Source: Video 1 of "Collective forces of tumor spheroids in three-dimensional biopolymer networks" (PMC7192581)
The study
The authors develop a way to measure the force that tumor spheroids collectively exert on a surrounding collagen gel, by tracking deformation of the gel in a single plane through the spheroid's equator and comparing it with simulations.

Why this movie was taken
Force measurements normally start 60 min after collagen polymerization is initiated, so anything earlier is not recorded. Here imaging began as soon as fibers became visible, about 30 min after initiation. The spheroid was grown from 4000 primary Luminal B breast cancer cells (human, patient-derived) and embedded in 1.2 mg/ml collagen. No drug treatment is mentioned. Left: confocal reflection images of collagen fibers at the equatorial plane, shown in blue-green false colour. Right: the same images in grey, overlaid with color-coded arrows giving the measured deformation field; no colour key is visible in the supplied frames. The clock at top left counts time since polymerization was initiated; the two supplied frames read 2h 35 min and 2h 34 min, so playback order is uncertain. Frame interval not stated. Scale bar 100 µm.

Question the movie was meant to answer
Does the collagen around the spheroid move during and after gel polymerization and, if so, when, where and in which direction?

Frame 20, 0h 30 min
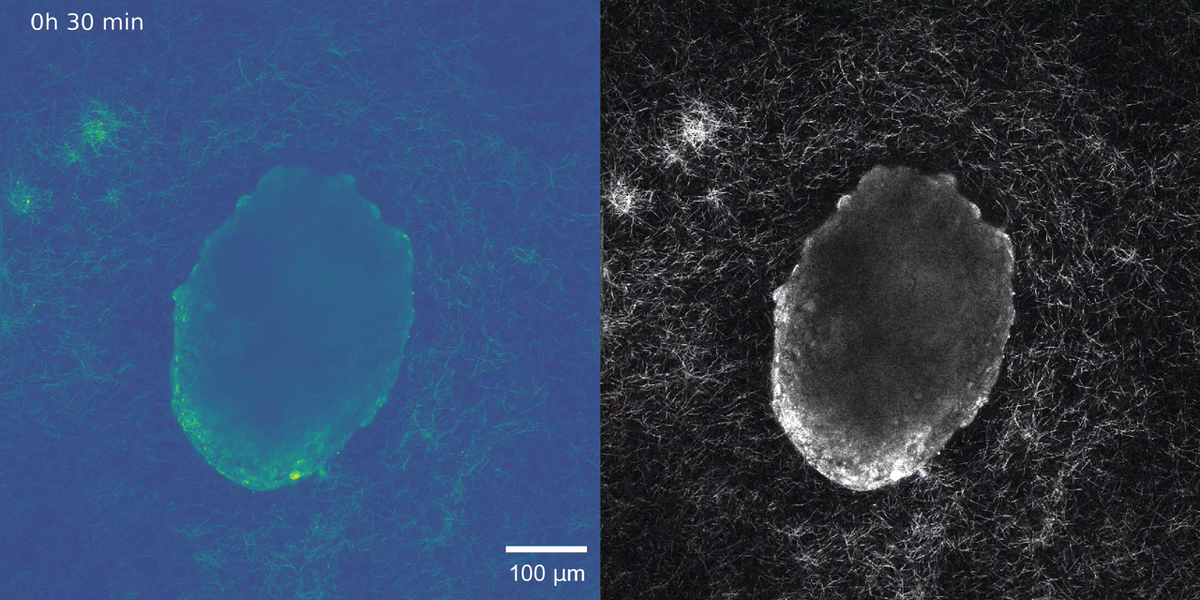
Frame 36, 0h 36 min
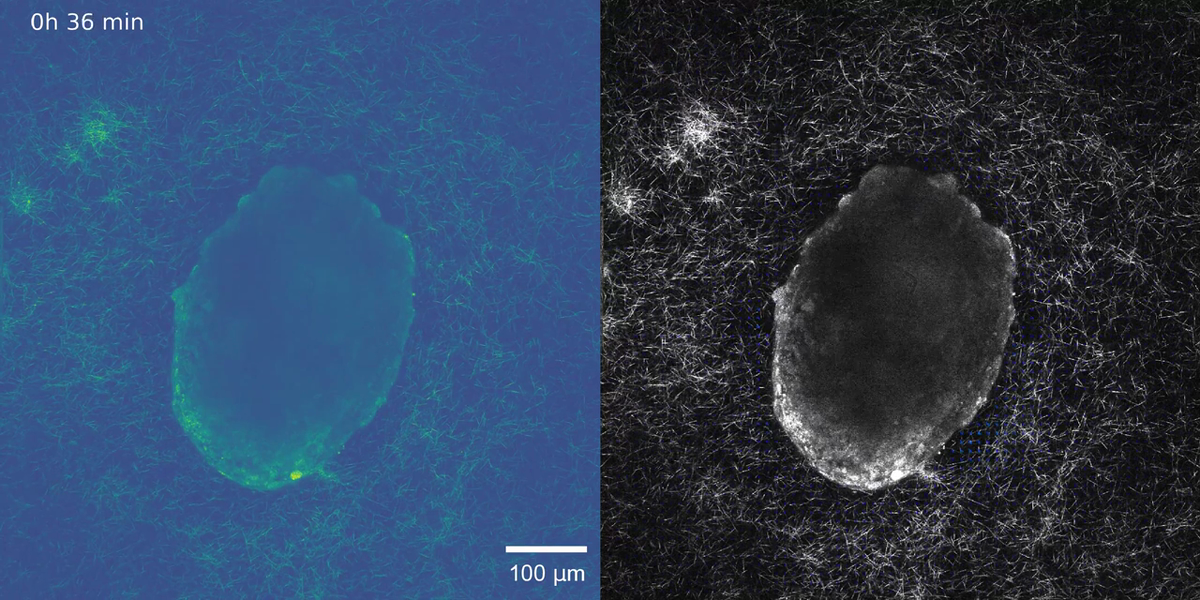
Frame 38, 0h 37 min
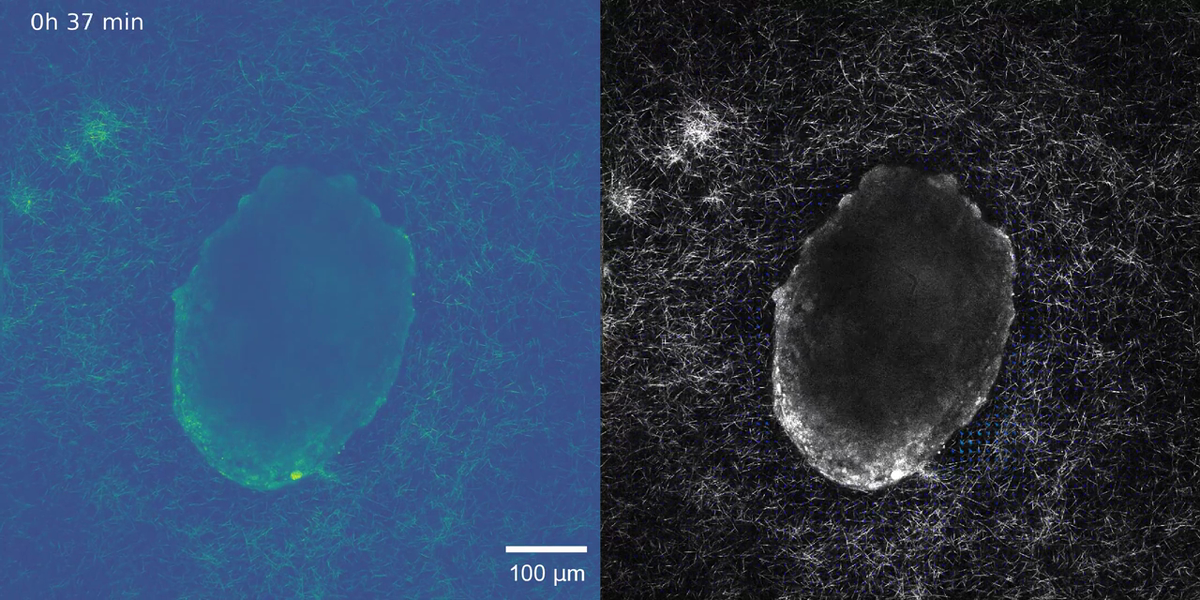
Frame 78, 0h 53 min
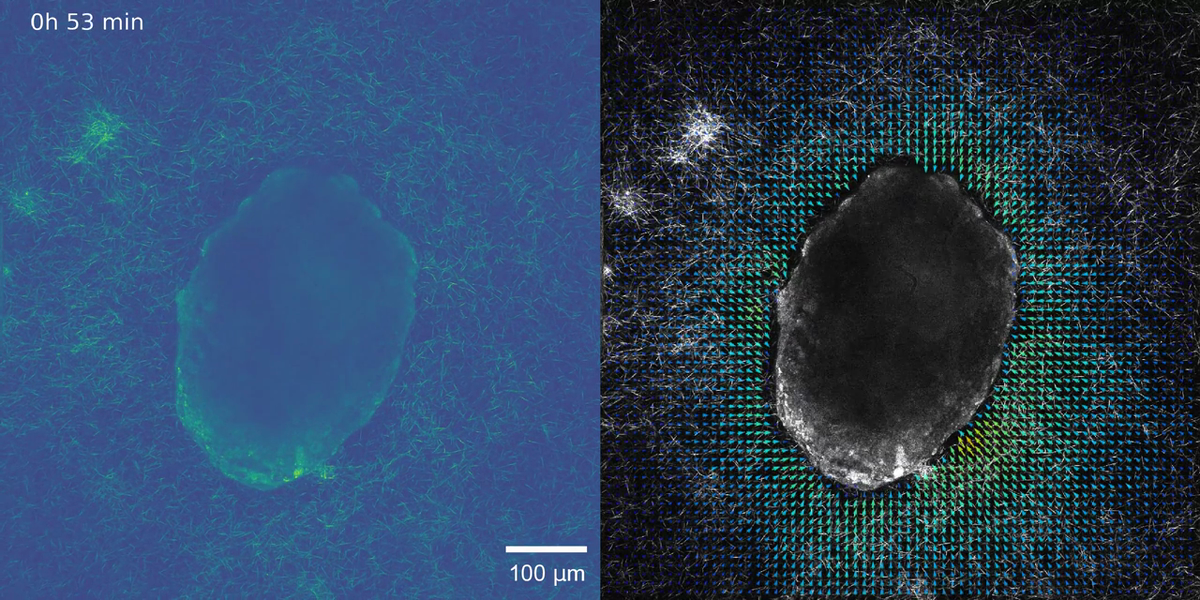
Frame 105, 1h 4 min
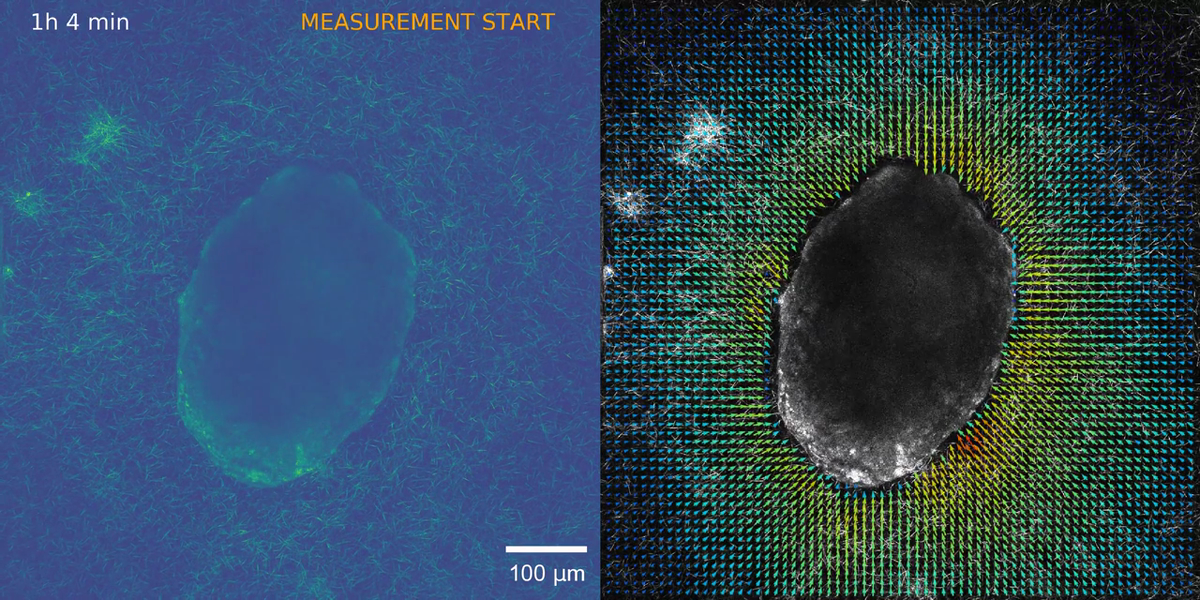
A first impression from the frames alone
Inward gel motion keeps a nearly constant speed while the collagen is still setting. Seen: nearby collagen moves inward at about 0.2 µm per minute from the 30 min reference to beyond 1 h. There is no visible kink when fiber contrast levels off near 50 min. Known: collagen gels stiffen as they assemble, so a fixed force should give slowing motion. Inference: the collective traction may rise along with gel stiffness, through recruitment of adhesions or mechanosensing, so that the cells behave more like a speed-controlled than a force-controlled contractor. Alternatively, mechanical gelation was already nearly complete at 30 min, and contrast reports thickening rather than stiffness.

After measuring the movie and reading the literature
Steady early gel pull needs no stiffness sensing
One tumour ball drew in the collagen near it at a roughly steady 0.2 µm per minute from 30 to about 80 minutes, but four of five other balls filmed in finished gels pull at similar speeds, so the steady speed by itself is not evidence that cells match their force to a hardening gel.

A spheroid of patient-derived breast cancer cells was filmed while the collagen around it was still becoming visible. The first reader saw nearby gel move inward at a steady 0.2 µm/min and asked whether the cells increase their pull as the gel hardens. That cause cannot be tested here: stiffness was not measured, no spheroid-free gel was filmed, and only one spheroid was recorded in this window.

The steady motion is real. With drift fitted and synthetic shifts correctly recovered, gel 25-75 µm from the surface moves in at 0.17-0.24 µm/min between 30 and 65 min. Displacement is straight to within 0.08 µm over 30-70 min, and speed does not change at 50 min in any of four distance bins. All eight angular blocks move inward. It is not perfectly constant: it dips at 65-70 min, recovers, and slows about threefold after 80 min. Farther out the gel speeds up and the falloff with distance becomes shallower, exponent 1.4 to about 0.4.

The interpretation does not follow. First, 'still setting' holds weakly: fibre contrast is 79-87% of plateau by 32-35 min. Contrast is not stiffness, but rheology of another collagen recipe shows optical and mechanical setting together. Second, a fixed force on an elastic gel gives no further motion, so continued inflow already means rising force or creep (inference). Third, in already set gels 4 of 5 spheroids or tumoroids reach similar speeds; three of five speed up at first, two slow from the start. Coupling to hardening is therefore not required, though not excluded. Fourth, the spheroid body does not obviously set the pace: gel outruns the rim in 22 of 24 sectors at 33-60 min (0.21 vs 0.10 µm/min). Against this, the two nearly match by 90-120 min.

The paper contains the core observation. Figure 1-figure supplement 1 converts this movie into pressure, rising almost linearly from 30 to 75 min and then bending. The authors use it to estimate an 11 Pa offset and do not discuss the steady rate. The nearest other work reports immediate contraction with a well-defined speed for CT26 spheroids and gel inflow decoupled from the spheroid edge for glioma spheroids.

What stays open is whether modulus keeps rising after 35 min. Apparent faster inflow before 30 min would suit a stiffening gel, but drift and sparse fibres make it unusable. The outward spreading is the most interesting extra; strain nonlinearity, creep or drainage could each explain it, and this movie does not separate them.

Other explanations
1. Force rises in step with stiffening gel (the reader's proposal). About 10%. For: speed is flat over 30-65 min while contrast still climbs about 15-25%. Against: similar speeds in set gel in 4 of 5 movies. Needs time-resolved modulus; cannot be run here.
2. Speed-controlled contraction set by spheroid shrinking or rounding. About 8%. For: rim and gel speeds nearly match at 90-120 min (0.105 vs 0.115), and rim outruns gel in a few sectors (2 of 24 at 33-60, 5 of 24 at 60-90). Against: rim at half the gel speed at 33-60; gel speed falls about threefold after 80 min with fibre contrast falling only slightly (5.4 to 4.6).
3. Creep, plastic flow or drainage of fresh gel under a roughly fixed pull. About 17%. For: field flattens and spreads (exponent 1.44 to 0.4). Against: strain nonlinearity, modelled in the paper, also flattens it. Not separable here.
4. Drift, focus or tracking artefact, or whole-gel shrinkage. About 5% for 30-80 min. Against: fitted drift is small after 30 min, synthetic control passes, 8 of 8 blocks inward. No spheroid-free gel was filmed, so whole-gel shrinkage toward the field centre is untested. Serious before 30 min.

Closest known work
PMC7192581 (opened; source): same data plotted as near-linear pressure against time; no claim about speed or setting.
PMC4896628 (passages opened; CT26): contraction starts immediately after sample preparation with a well-defined speed, rises linearly to 12 h; late slowing ascribed to collagen stiffening. Same: early PIV speed. Differs: hours, not minutes, and not the setting phase.
PMC11069407 (passages opened): collagen drawn toward glioma spheroids even when the spheroid expands, gel accumulating at the rim. Same: gel moving independently of the spheroid edge. Differs: setting phase not examined.
PMC9967780 (passages opened): collagen G' and turbidity rise together, then G' stabilises; different recipe.
PMC11078555 (opened): breast spheroids on pre-polymerised gel pull the matrix.
Left as new after these: only the explicit statement that near-surface speed is flat across the contrast plateau, and the shallower falloff during 30-80 min, in one spheroid.

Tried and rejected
Threshold outlining of the spheroid failed once fibres brightened; replaced by sector-wise edge tracking (0.6 µm steps, coarse). A first-pass script crashed and was rerun. A faster inflow before 30 min was not accepted as a hidden kink: few fibres, drift up to 0.8 µm/min, uneven sectors, undetermined exponent. A simpler exponent fit gave -0.6 before 30 min but the drift-fitted value is too uncertain to use. Searches for a time-resolved modulus of this collagen mix found none.

